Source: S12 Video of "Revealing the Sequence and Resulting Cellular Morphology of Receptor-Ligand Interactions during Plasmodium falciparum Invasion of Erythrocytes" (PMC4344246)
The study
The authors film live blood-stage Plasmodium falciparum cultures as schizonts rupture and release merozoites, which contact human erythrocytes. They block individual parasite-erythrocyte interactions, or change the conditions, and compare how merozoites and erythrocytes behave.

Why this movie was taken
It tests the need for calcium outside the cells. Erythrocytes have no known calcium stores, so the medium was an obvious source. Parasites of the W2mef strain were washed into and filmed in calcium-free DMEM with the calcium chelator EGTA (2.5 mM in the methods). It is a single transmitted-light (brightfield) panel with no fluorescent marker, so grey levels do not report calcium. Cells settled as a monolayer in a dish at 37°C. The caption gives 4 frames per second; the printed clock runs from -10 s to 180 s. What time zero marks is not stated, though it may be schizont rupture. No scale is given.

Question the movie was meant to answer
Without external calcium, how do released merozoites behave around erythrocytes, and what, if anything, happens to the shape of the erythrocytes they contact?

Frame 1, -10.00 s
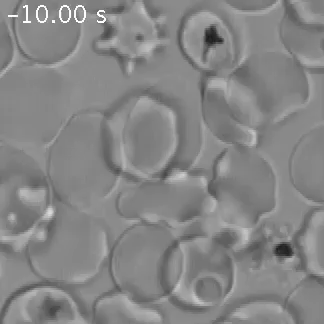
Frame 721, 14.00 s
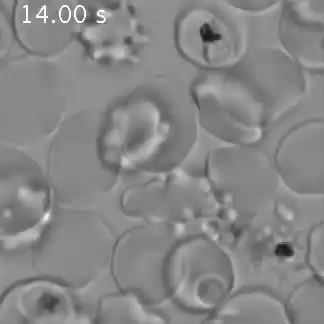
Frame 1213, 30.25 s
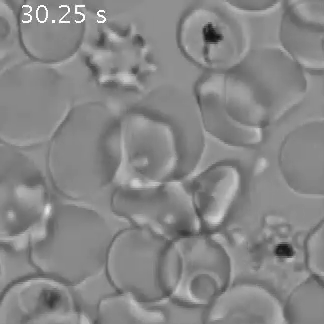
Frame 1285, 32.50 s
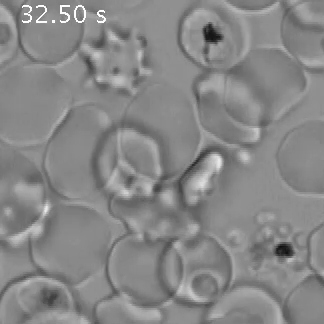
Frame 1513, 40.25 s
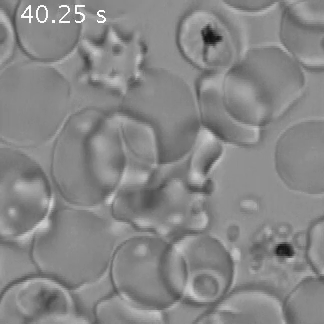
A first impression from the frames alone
The cells that later become the slender and ragged cells are already irregular before merozoite release. At -10 s and -4.75 s the lumpy cell already has uneven upper and lower margins with bright bumps. Its right-hand neighbour is angular and notched, while most nearby erythrocytes are smooth. These two cells later give the slender club and the scalloped ragged cell. The later scallops could therefore partly reflect an earlier state: crowding, contact with the swollen schizont, adhesion to the dish, or attack by merozoites from the older rupture beside the pigment remnant. This matters because the scallops are the main ambiguous evidence for or against echinocytosis without calcium. The earlier shapes are seen; the causal link is inferred.

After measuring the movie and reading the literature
Two red cells looked ragged before parasite release
In one calcium-free film, the two red blood cells that end up most misshapen were already lumpy or notched before parasites left the neighbouring infected cell, so their later raggedness cannot be assumed to come only from those parasites.

The test that matters most could not be run: whether an irregular starting shape predicts later deformation. Only two cells were followed, both touch the schizont, and no second calcium-free film with a pre-release view was available. What follows concerns those two cells only.

The film asks how red cells react to merozoites without external calcium. Two cells beside the schizont become its most distorted: one a slender club, the other a scalloped plate. Both (2 of 2) were already misshapen ten seconds before release. The future club is elongated and lumpy; the future plate has a corner and a notch facing open medium, so that notch is not another cell's outline. It is 3-4 pixels deep, steady to under a pixel. I followed both cells through flipping and folding at 0.33 s sampling, and identities hold.

Persistence is shown for one cell, briefly. At fixed angles the plate cell's early shape seems to vanish, but the outline turns slowly. Allowing for rotation, the match is 0.83-0.86 for six seconds after release, beyond phase-randomised surrogates. At 17-20 s it is 0.51, no better than chance; at 25-29 s 0.64, only modestly better, while unrelated cells reach 0.48-0.52. New dents appear as small bodies work on the cell. After it flips at 30 s no early notch can be matched to a late scallop. Its measured irregularity at 82-180 s is no clearly greater than before. For the club, persistence is unproven, and its folding comes afterwards.

The outline measure is weak. It ranks both cells above three neighbours (4.7% and 5.7% against 2.2-3.4%), but a fourth neighbour with an overlapped outline was as rough in an earlier metric, round cells elsewhere scored up to 6.8%, and S3's visibly lobed cell only 3.1%. The claim rests on the visible notch and lumps.

Cause is untested. Schizont contact, an older rupture nearby and handling all remain. By eye, irregular cells precede release in 3 of 4 other films with that view: S1, S3 and S9, not S8. That makes ordinary variation plausible.

The paper reports normal deformation and no echinocytosis without calcium; I found nothing on starting shape. Its 229 scored contacts are not threatened by two cells. Mild echinocytes in prepared red cells are known. What remains is a caution about this clip: the plate cell's ragged end shape is not, alone, evidence for echinocytosis.

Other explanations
Accounts of the whole later shape:
1. All scallops made by the newly released merozoites: about 5%. Against: irregular 10 s before release. For: contacts do reshape both cells, and late scallops cannot be matched to early notches.
2. Early notches are only overlapping outlines: about 5%. Against: RN notch is against open background and moves with the cell. For: LC upper edge and RN lower-left edge do overlap others.
3. Focus or compression artefact: under 3%; many frames agree.

Causes of the early shape, none tested:
4. Handling, medium or cell age: about 40%. For: crenated cell at upper left from frame 1; irregular cells in S1 and S3. Against: most S12 neighbours look smooth.
5. Pushing or adhesion by the schizont: about 25%. For: it touches both cells, and LC's right tip shifts with it. Against: bumps lie away from it too; most schizont neighbours in S8 and S3 are smooth by eye.
6. Merozoites of the older rupture: about 25%. For: pigment remnant and rounded bodies near RN at frame 1. Against: no body sits in the RN notch; that rupture is off film.
Remaining 10%: other or mixed.

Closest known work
Nearest opened: PMC4735681 (passages): prepared (resealed) erythrocytes in invasion assays were a mixture of normal and mildly echinocytic cells without loss of invasion. Same: irregular cells occur without merozoites. Differs: resealed cells, no tracking. Left as new: only that two particular cells in this clip were irregular before release.
PMC4344246 (source, opened by passages): same movie, scores shape after contact; no starting shape found.
PMC10113305 (opened by passages): PIEZO1 activation makes echinocytes beforehand and reduces attachment, deformation and invasion. Same: starting shape can matter. Differs: drug and calcium driven, and less rather than more deformation, which speaks against a predisposition reading.
PMC3564835, PMC5333951, PMC6884832: openings only, not opened; none of those openings describes starting outline.

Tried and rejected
Curvature sign changes: 9-17 concavities even on smooth cells; dropped. Fixed-angle correlation: -0.45 to -0.5 at 17-29 s for RN, against persistence; the kymograph showed rotation, so rotation was allowed, and the late match is still weak. LC correlation 0.79-0.95: dropped, mostly elongation, and a control scores 0.82-0.98. So LC persistence is unproven. Dent counts and cross-movie residuals: traces jump to neighbouring cells; S3's visibly lobed cell scored only 3.1%, less than a neighbour at 3.6%, so the measure fails a positive case; S1 and S9 cells reach 4.5-4.8%, like RN. S15's crenated cell drifts in from out of focus and says nothing about onset.

